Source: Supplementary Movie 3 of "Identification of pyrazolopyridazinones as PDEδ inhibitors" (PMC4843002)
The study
PDEδ is a protein that binds prenylated Ras proteins and helps keep them at the plasma membrane. The authors compare two compounds that bind its prenyl pocket, Deltarasin and Deltazinone 1, and PDEδ knockdown in human pancreatic cancer cell lines that differ in their dependence on oncogenic KRas.

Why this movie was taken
It belongs to a set of six long time-lapse movies of two lines, PANC-1 (KRas G12D, earlier classed as not KRas-dependent) and Panc-Tu-I (KRas G12V, classed as KRas-dependent), each given DMSO, 5 µM Deltarasin or 10 µM Deltazinone 1. By its caption, this one shows PANC-1 cells given 5 µM Deltarasin immediately before filming. Single greyscale field of cultured cells; no fluorescent marker is mentioned. The printed clock runs from 00:00 to 71:00 (hours), 72 frames, about one per hour. No scale is given.

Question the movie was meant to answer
How do the number, shape and survival of these cells change, if at all, over three days after the compound is added?

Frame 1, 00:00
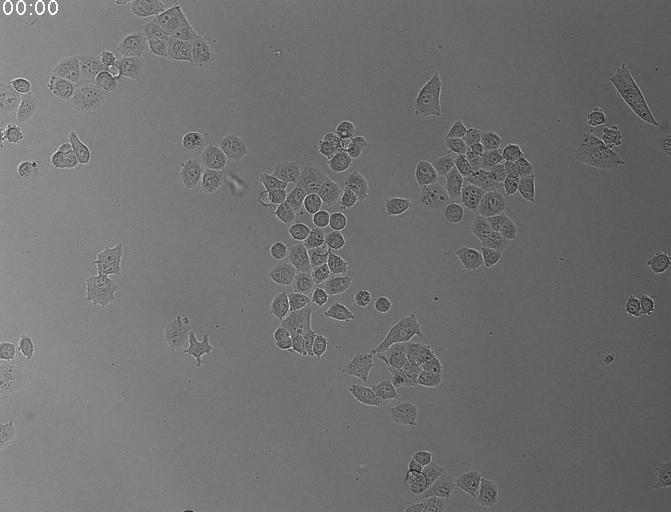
These are PANC-1 cells, a human pancreatic carcinoma line driven by KRas G12D, growing attached to the dish as epithelial islands. KRas carries a farnesyl tail and a positively charged stretch that hold it on the inner face of the plasma membrane, where it signals for growth and survival. From other work, KRas continually leaks onto internal membranes; PDEδ shields its prenyl tail in the cytosol, Arl2 releases it near the nucleus, and vesicles return it to the surface. Deltarasin fills PDEδ's prenyl pocket, so KRas should drift onto internal membranes and signal less. PANC-1 was classed as KRas-independent, so heavy death here would raise the question of effects beyond KRas.

With the drug only just added, the cells give essentially a baseline. They are sparse, with ample room to divide: well over a hundred sit in loose islands, plus scattered singles. Many are flat and polygonal, with visible nuclei and tight contact with neighbours, so adhesion is intact. Others are round and refractile, too many for all to be mitotic; some are probably still spreading after plating. Several single cells have spiky margins, consistent with protrusions or retraction fibres. A few small, rough cells may already be unhealthy, but widespread death is not evident.

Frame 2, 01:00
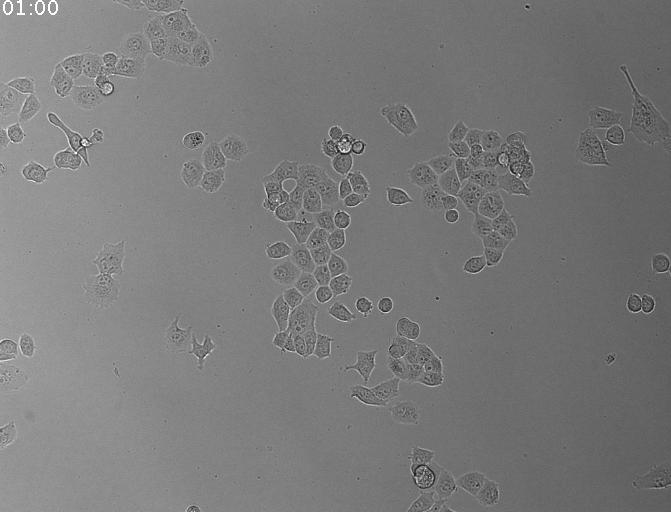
In the first hour after Deltarasin the cells are motile and mostly still attached, with no wave of death. Several round cells in the central island have flattened into polygons pressed against their neighbours, supporting the earlier guess that some were still spreading: integrin adhesions and actin-driven protrusion widen the footprint while cell-cell contacts tighten. A gap has opened within that island, so its contacts are still being rearranged.

Single cells are polarising. The large spindle cell near the field's edge has shifted its body while a long tail stays anchored near its former tip, probably because rear adhesions release slowly. Another has drawn out into a thin, branched shape beside its neighbours.

A few cells are round and bright, and one at the lower island has a thick, sharp outline; mitotic rounding, detachment or early injury all fit. KRas may already be redistributing, but these frames cannot show it, and without the DMSO movie none of this behaviour can be assigned to the drug.

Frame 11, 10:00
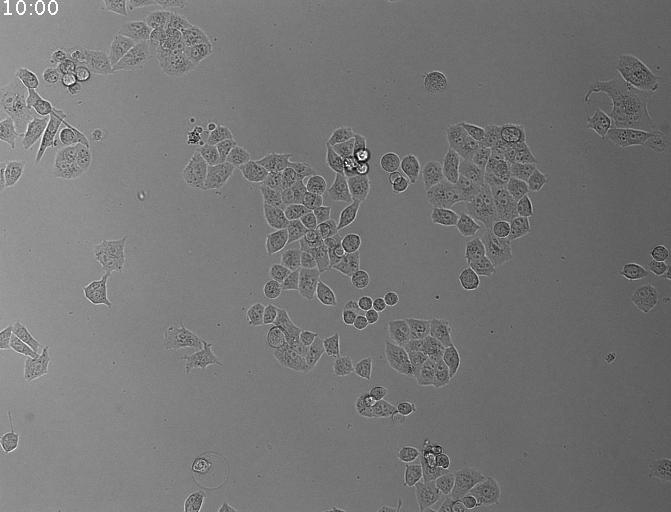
The PANC-1 population is still growing through the first ten hours of Deltarasin: division outpaces the few visible deaths. Between the central and lower islands, one of three loose neighbours split by 07:00 and the other two rounded and split by 10:00, leaving a cluster of about six small round daughters. Two more single cells close by also divided around 07:00. Most cells keep tight contacts, so adhesion and the cell cycle are largely intact.

Migration is remodelling the islands. The central island has closed its gap and linked to the small island beside it, while its lower part has separated. The large spindle cell released its tail within an hour, supporting slow rear detachment.

One cell beside that small island broke into blebs by 06:00, consistent with apoptosis. The thick-outlined cell in the lowest island stayed round for hours before giving way to vesicular remnants, making injury likelier than normal mitosis. Another cell carries a huge, thin membrane balloon, probably from lytic death. Such scattered losses could be background; rounded and refractile cells also dot the early hours of the DMSO field.

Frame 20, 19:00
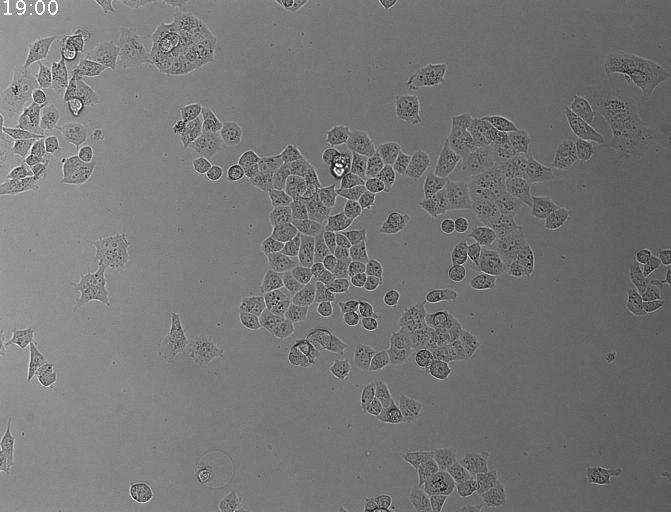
The PANC-1 population keeps dividing through 19 hours, so Deltarasin, if present as captioned, has not stopped the cell cycle or caused broad killing. The isolated round cell above the islands became two daughters by 11:00, which flattened and crawled apart. Beside the large right-hand island, another round cell split into a pair within the last hour. The small cluster near the field's edge has also gained cells, probably by division.

The small cluster of new daughters between the islands is dispersing: its cells spread, elongate and migrate, some rounding again, so contacts there are weak. Elsewhere, cells now bridge the central island and its neighbours.

Death stays local: bright remnants persist in the small upper island, while debris in the lowest island has gone. One cell below the central island carries a large, changing round compartment, perhaps a vacuole, an engulfed neighbour, or a rounded cell sitting on top of it. Continued growth fits PANC-1's classification as KRas-independent, but slower division than in DMSO remains possible.

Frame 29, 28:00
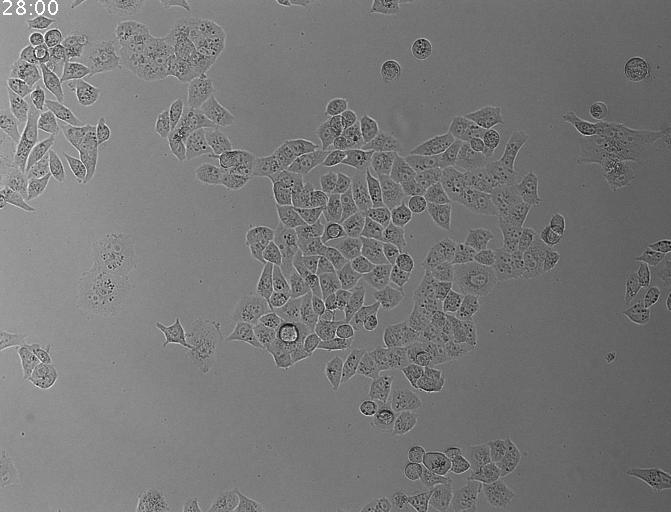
PANC-1 islands are fusing into a sheet as cells keep dividing and close the gaps between them. By 28:00 the central island joins its neighbours on both sides and the lower island, so motile edges are making lasting contacts. In the loose island near the field's corner, cells instead elongate and stay scattered.

The isolated sisters born by 11:00 rounded up together within the last two hours. If both are entering mitosis, their cycle took roughly 17 hours, arguing against a general cell-cycle block by Deltarasin. The large flat cell beyond the right-hand island rounded by 22:00 and remains round six hours later, too long for a typical mitosis; delayed mitosis or injury could explain it. Near it, a cell blebbed between 20:00 and 22:00, and a shrunken round body with a thin halo lies there by 27:00, consistent with cell death.

Two spiky single cells have spread very thin, their granules conspicuous; stress or senescence is possible, but unproven. The cell with the round compartment has joined the central island, and its compartment persists. Bright remnants have largely cleared; death remains scattered.

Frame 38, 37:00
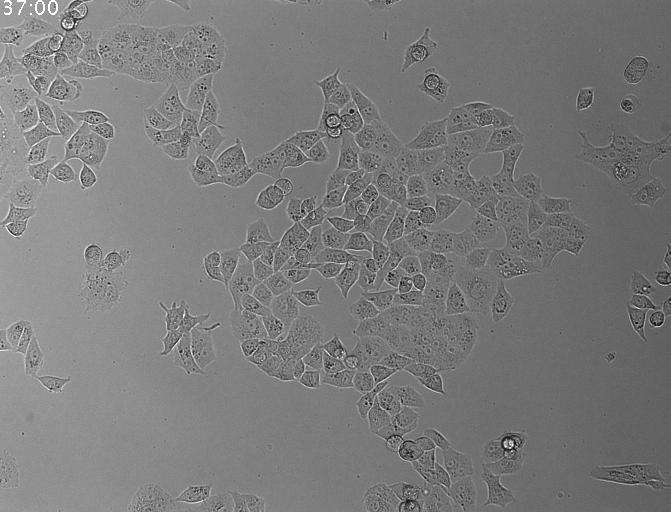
PANC-1 cells are still proliferating and rearranging their islands under Deltarasin, and the sheet now reaches the lowest island. Inside it, broad flat cells keep wide contacts while smaller neighbours crowd and pull apart, leaving open spaces. At its margin, cells touched the isolated spiky cells by 30:00–32:00; by 35:00 the bridge had broken, leaving a separate small cluster.

The isolated sisters both divided: by 29:00 each round cell had become a pair. Their cycle therefore took about 18 hours, arguing against a general cell-cycle block. In each pair one daughter spread at once while the other stayed round, and from 30:00 to 37:00 each round daughter sits on top of its flat sister, so some new cells are slow to attach or are injured.

One very thin, granular cell rounded by 36:00 and became two rounded bodies by 37:00, probably daughters. That weakens senescence for this cell. The large round cell beyond the right-hand island has stayed rounded for about 15 hours, making arrest or injury likelier than normal mitosis.

The round compartment dimmed and merged into a broad flat cell at 31:00–33:00. The perched daughters looked much the same, so a round cell that spread again fits as well as an emptying vacuole. A few refractile cells may be injured, but there is no death wave.

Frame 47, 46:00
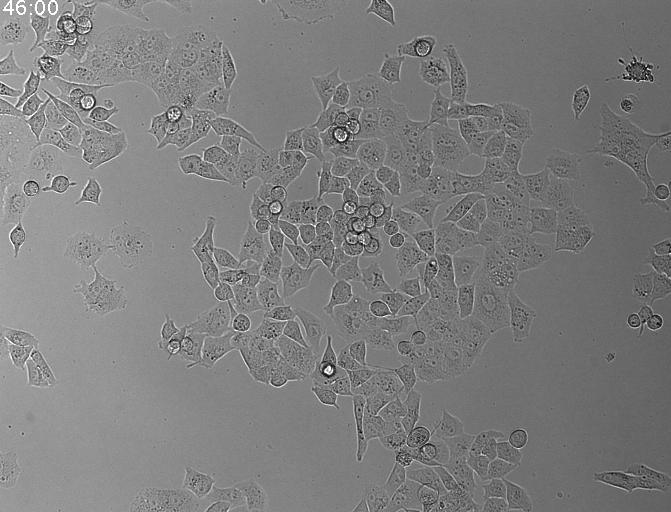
PANC-1 cells are still dividing, but some in the crowded middle of the sheet are losing their spread shape. From about 42:00 small cells there round up, and by 46:00 roughly ten sit in a tight refractile cluster. Pairs suggest recent divisions, but the cluster's persistence for several hours suggests more than brief mitotic rounding; crowding, weak adhesion or drug stress are all possible. Most have not blebbed or broken up, so this is not yet a death wave.

Slow spreading after division can look like this. One round daughter that had sat on its flat sister since 29:00–30:00 finally spread at 40:00, leaving two flat neighbours, so it was alive and only late to attach. The other perched daughter is still round.

The large cell beyond the right-hand island, rounded since 22:00, became two-lobed at 39:00–43:00 without separating, was still whole at 45:00 and is a dark, spiky remnant by 46:00. Its abrupt collapse after a day supports injury or death after prolonged arrest. A refractile cell near the sheet's lower edge has persisted since 38:00 and may be dying.

Elsewhere, the thin granular cell's rounded products re-flattened by 38:00 and drew apart, supporting division. The separate spiky cluster has rejoined the sheet, so new contacts still form.

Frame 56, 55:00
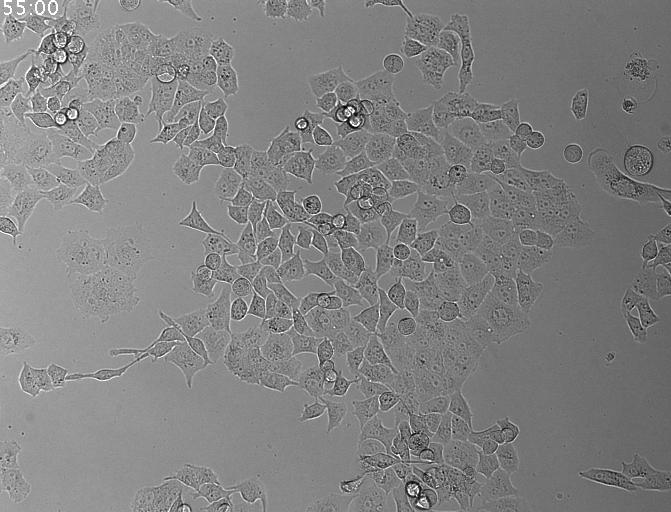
PANC-1 cells in the crowded centre are regaining adhesion rather than dying. The refractile cluster noted at 46:00 kept roughly ten cells until about 49:00–51:00, shrank to about half by 54:00, and by 55:00 only a few of its cells are still round among flattened neighbours. Gradual recovery without a trail of debris favours reversible rounding, probably crowding plus recent division, over Deltarasin killing. The round cells near the right-hand edge also spread into polygons, and a round pair on the right-hand island, present at 53:00, has flattened by 55:00, as new daughters would.

The refractile cell at the sheet's lower edge lost its bright rounding by 55:00, so my call that it was dying is no longer secure. Migration continues: from about 52:00 elongated cells left the sheet's lower left margin in a chain, reaching a small isolated group by 55:00. The thin granular cells have spread into one broad patch, still viable.

Some stress remains. Refractile clusters persist at the upper margins, and the remnant of the long-rounded cell has a faint membrane balloon, suggesting lysis. Nearby, a very large cell rounded by 54:00; while spread it seemed to hold more than one nucleus, so late mitosis of a polyploid cell or injury both fit.

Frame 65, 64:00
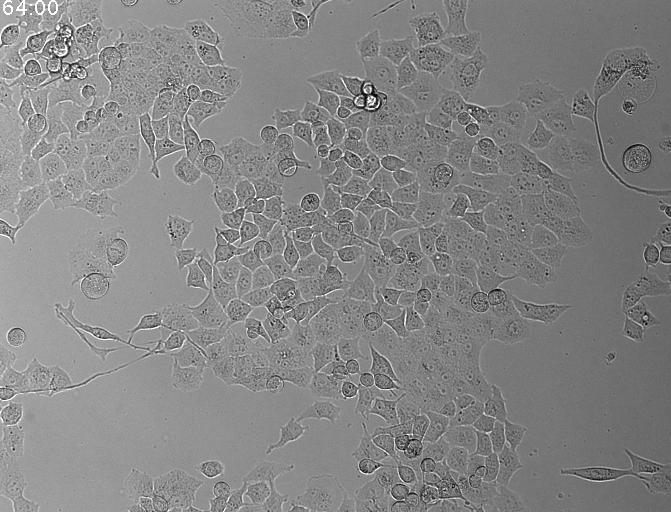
PANC-1 cells keep their sheet intact and go on dividing at 64 hours of Deltarasin, with numbers still high and the crowded centre packed into small polygonal cells. Some of those cells rounded again at 56:00 but had re-flattened by about 58:00, which supports reversible rounding. In the thin granular patch one cell rounded at 59:00, was a pair at 60:00 and had spread again by 61:00, a brisk division. It was itself born at about 37:00, so its cycle took about 23 hours. Two large rounded cells stand there at 64:00; mitotic entry is likely but unproven.

Motility persists. The large spindle cell beside the right-hand island has crawled to the dead cell's remnant, drawing out a long, thin tail from 58:00 as its rear stays anchored; engulfment is possible, but overlap alone does not show it. A spindle cell left the sheet's left margin by 62:00.

The very large cell has stayed round for about ten hours, favouring mitotic arrest or injury over normal mitosis. A coarsely granular round cell also persists in a central gap, probably stressed. Neither amounts to mass killing.

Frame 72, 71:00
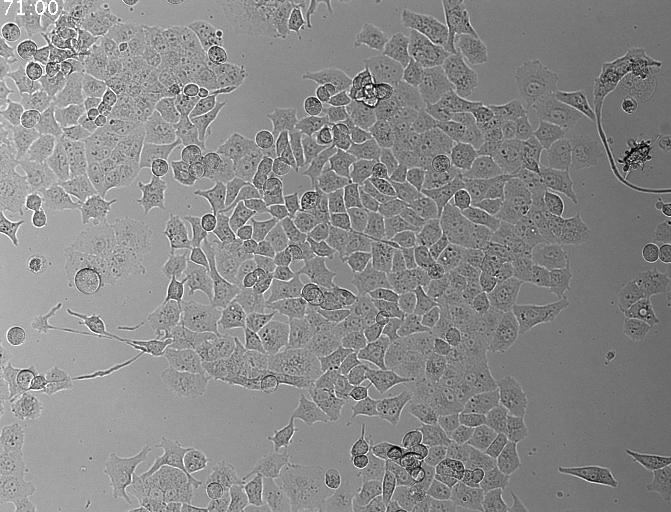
PANC-1 cells end the three days as a dense, living sheet, far more numerous than at the start. In the centre, scattered cells round around 66:00 and others re-flatten by 71:00, so adhesion and probably division continue.

The very large cell beyond the sheet, rounded since 54:00, was whole at 70:00 but is a dark, spiky remnant by 71:00. This repeats the collapse seen at 46:00, strengthening the case for death after prolonged rounding. A failed mitosis in a polyploid cell is plausible, but no chromosomes are resolved. In the thin granular patch, one rounded cell spread again by 66:00 without clearly dividing; its partner is still round after seven hours, so normal mitosis looks less likely for that one.

The large spindle cell's tail has stayed anchored since 58:00, and the remnant it overlaps persists, giving no sign of engulfment.

Net growth with scattered death fits KRas independence. The area covered by cells has grown about threefold over the three days, and the PANC-1 field given DMSO grew by much the same factor, so, if the caption is right, Deltarasin shows no strong general toxicity or large growth delay here. One field of each, measured by area rather than cell number, could still hide a modest effect.

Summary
PANC-1 cells carry KRas G12D, which signals from the plasma membrane. From other work, PDEδ keeps prenylated KRas soluble so that it can be returned there, and Deltarasin blocks PDEδ's prenyl pocket. This unlabelled movie shows only the cells' behaviour, not KRas.

At 00:00 about 150 cells sat in loose islands, some probably still spreading. Within an hour, several flattened and tightened their contacts. By 10:00 loose cells had divided into small daughters, and by 11:00 an isolated round cell had become two. Those two sisters both divided again by 29:00, about 18 hours later. Migration and growth joined the islands by 28:00 into a sheet that reached the lowest island by 37:00. Cells in the crowded centre rounded from about 42:00, but most had re-flattened by 55:00. By 71:00 several hundred cells formed a dense sheet, with elongated cells migrating from its margin. Deaths were scattered: blebbing at 06:00 and around 21:00, a membrane balloon at 10:00, and two large cells that collapsed after prolonged rounding, by 46:00 and 71:00.

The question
The movie answers the question well for gross survival and growth. The area covered by cells rises about threefold from 00:00 to 71:00, so division exceeds visible death, and the companion PANC-1 field given DMSO grows by about the same factor. Most cells stay attached and polygonal, while others elongate, spread very thin or round up; much of the central rounding reverses (46:00 to 55:00). The DMSO field also has refractile clusters and long-rounded cells, so these are not specific to the drug; its final sheet looks flatter and less gapped, but one field cannot show that this is a drug effect. In the companion Panc-Tu-I movie labelled 5 µM Deltarasin, by contrast, the islands contract into refractile clumps by 48:00. If the captions are right, this contrast fits PANC-1's KRas-independent classification. Deltarasin also has off-target effects in other cells, including binding to UNC119A at 5 µM (PMC11181323) and toxicity to fibroblasts with normal KRas (PMC5833846). Small changes in division or death rate would need cell counts in replicate fields, and target engagement was not measured.

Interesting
Two very large cells rounded for about 24 hours (22:00–46:00) and 17 hours (54:00–71:00), then collapsed. The second seemed to hold more than one nucleus while spread, so polyploid cells may have died after failed mitosis. The timing is secure, the cause is not. A cell in the DMSO field also stayed round for more than a day, so the drug need not be involved. H2B and tubulin reporters with a caspase sensor, with and without drug, would separate arrest from injury.

Some daughters are slow to spread. After both sisters divided at 29:00, each pair kept one daughter round on top of its flat sister, in one pair until 40:00. Tight refractile clusters in the crowded centre lasted hours, then mostly re-flattened, and may be many such daughters short of space; crowding that weakens adhesion is the alternative. I am fairly confident of the reversal, less of the cause. Varying plating density, with cell-cycle and adhesion reporters and myosin inhibition, would test this.

Compact, smooth-edged islands coexist with scattered, elongated cells, clearly by 37:00, and chains leave the sheet at 55:00. This could reflect mixed epithelial and mesenchymal-like states; in other work, PANC-1 clones differ strongly in shape and in such markers (PMC9101310). The difference in shape is clear here, the states are a guess. E-cadherin and vimentin staining after tracking would test them.

